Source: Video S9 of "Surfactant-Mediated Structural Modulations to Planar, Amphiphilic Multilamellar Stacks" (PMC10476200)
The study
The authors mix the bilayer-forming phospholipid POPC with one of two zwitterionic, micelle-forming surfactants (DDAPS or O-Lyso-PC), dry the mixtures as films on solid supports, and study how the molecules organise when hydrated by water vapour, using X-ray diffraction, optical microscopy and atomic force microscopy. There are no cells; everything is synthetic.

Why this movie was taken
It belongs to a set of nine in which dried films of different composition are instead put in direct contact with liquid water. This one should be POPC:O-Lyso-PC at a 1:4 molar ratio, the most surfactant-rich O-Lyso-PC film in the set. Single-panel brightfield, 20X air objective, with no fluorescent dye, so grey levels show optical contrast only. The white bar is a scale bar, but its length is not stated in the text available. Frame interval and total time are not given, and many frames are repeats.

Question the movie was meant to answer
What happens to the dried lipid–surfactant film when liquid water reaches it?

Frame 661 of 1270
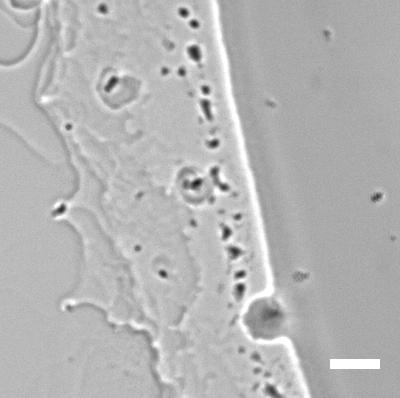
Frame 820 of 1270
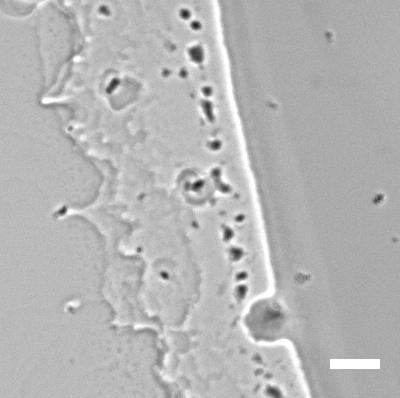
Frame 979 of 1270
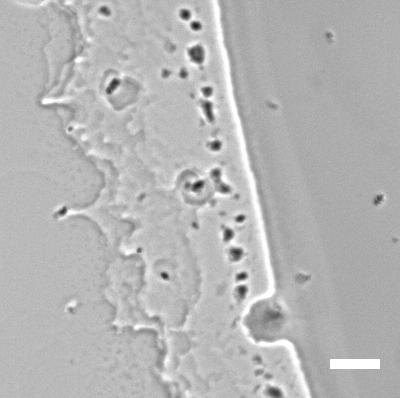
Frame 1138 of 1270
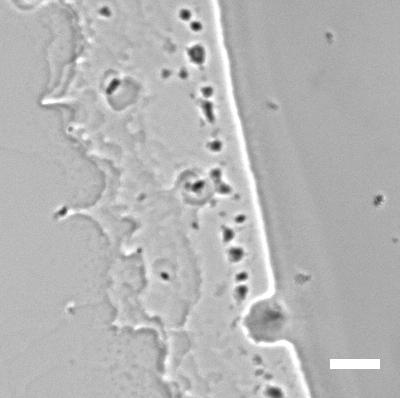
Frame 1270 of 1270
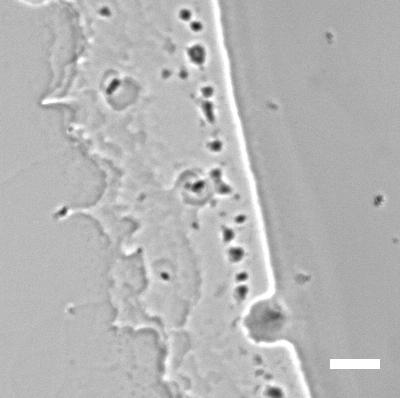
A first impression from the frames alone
Stranded residue seems to shrink while its thread to the strip becomes clearer. Seen: after the neck parts, the residue is a bright bead with a dark hook. Through about frames 907, 1052 and 1161 it looks progressively smaller, and it is only a small dot by 1270. The thread toward the lobe grows more distinct. The earlier notes mention the thread but not the shrinkage. Inference: a small, strongly curved lipid body could drain along a lipid or liquid thread into the larger strip, driven by capillary pressure. Loss of water or slow dissolution into a thin film could also shrink it. If it is drainage, material still flows although the strip's edge looks arrested.

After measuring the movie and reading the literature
Stranded lipid bead shrinks beside receding film
One tiny bead of lipid and surfactant, left behind when a wet film pulled back, steadily lost about two thirds of its optical contrast, but the tests made here do not show that its material drained along the faint line joining it to the film.

Two tests of the proposed drainage came out against it or neutral, so I begin there. If the bead emptied through its thread, a stronger thread might go with faster loss; the correlation is -0.11 over 40 samples. The lobe at the thread's foot might grow; its edge instead retreats 2.5 px, somewhat less than the 4 px of two control stretches, and its texture rises only until about frame 950. A gain of volume cannot be measured in brightfield.

What is seen is simpler. The movie ends at the edge of a water drop, where hydrated POPC/O-Lyso-PC film draws back across the support and catches on deposits. At the lowest a finger narrows to a bright bead with a dark core, joined to the strip by a faint line. This one bead shrinks: integrated contrast falls to 0.35 and area to 0.42 between frames 796 and 1270, while 6 of 6 fixed controls change by no more than 11%. Focus softens after about frame 1100, but 43% was already lost by 1105. The other 2 of 3 pinned tips, still broadly joined to the strip, end at 0.92 and 0.95.

The thread claim needs correction. The line fades until about frame 979 and then strengthens. It is above background in 40 of 40 samples, so its parting was not seen. Its two sides differ in level, as a film step might; it need not be a tube.

The 1:2 movie is mixed. Of 4 stranded tips, 2 show clear net loss, one rises then falls, and one grows then holds. One tip loses contrast, regains it and loses it again while the isolated dot changes far less. That suggests exchange with the film, but its neck is weak, and passing film steps could alter contrast. No comparable body was seen in the other four movies opened; three were not opened.

Drying is not excluded. Nearby dark dots on average deepen while the bead shrinks, but a quarter of them fade, and their material is unknown.

The source paper describes liquid water only as dissolving the films. Figure S3, its one still figure of that experiment, shows no drop edge or stranded body. The nearest opened paper, PMC6510987, covers dewetting films that shed droplets and satellites. What is left as new is one measured shrinking bead with a persistent line. Its cause and route are untested; I put tether drainage at 0.2 and rate this a new case of a known kind.

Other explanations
1. WATER LOSS (0.3). For: the movie is at a drop edge. Against: 40 dark features near the strip, mostly halo dots, had median depth 1.11 at frame 1020 relative to 830 while the body lost, although their lower quartile was already 0.92; by 1255 the median was 0.83, and the isolated deposit also fell 14.3 -> 12.1. The dots may be other material or pits.
2. DISSOLVING OR SPREADING INTO THE GROUND FILM, tether irrelevant (0.3; overlaps the best explanation). For: terraces touch the body; loss rate unrelated to thread strength. Against: no contour was seen travelling outward in 3 of 3 ground kymographs, all noisy.
3. FOCUS, DRIFT OR COMPRESSION as sole cause (0.05). Against: 43% lost before the sharpness change with controls steady. It may produce the 1105-1135 step.
4. THE THREAD IS A TERRACE STEP, not a tube (0.5). For: level offset; contours pinned at deposits in the dry film; AFM in the source paper shows terraced bilayer steps, though only for POPC:DDAPS. Against: doublet several times stronger than ground contours.

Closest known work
NEAREST OPENED: PMC6510987 (keyword passages). Dewetting polymer films shed droplets; residual ridges break into droplets and satellites. Same: a receding film leaves small bodies through narrowing necks. Differs: polymer melt, no lamellar amphiphile or water, and the passages read do not describe a bead shrinking while tethered.
PMC4987529 (keyword passages): receding contact lines form cusps, rivulets and drops, or long-lived filaments. Same: cusp and lasting filament. Differs: driven coating, no emptying bead.
PMC10476200 (opened): same movie, not reported in what I read.
Not opened, leads only: PMC3211838 (lipid nanotube between vesicles), PMC5040479 (film dewetting to one drop).
LEFT AS NEW: one measured case of a stranded lipid-surfactant bead shrinking while an optical line to the film persists. Nine searches were made, none returning this case; they cover only open papers by title and abstract.

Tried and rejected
Focus, drift or codec as sole cause: rejected by 6 of 6 controls. Thread strength against loss rate: r = -0.11, against tether control. Lobe growth at the thread foot: edge retreats; texture gain early only. Outward-moving terraces: none clear, noisy. Power-law fits: linear and square-root equal (0.993), not informative. Deposit at (68,130) dropped as a control because its surroundings change as the film edge recedes there. Keyword absence search in the source discarded. Corrected from my first version: S7 'three tips lose contrast' narrowed to 2 of 4 with clear net loss; 'within 20 frames' replaced by finer timing; the search count is nine; tether drainage lowered from 0.3 to 0.2.

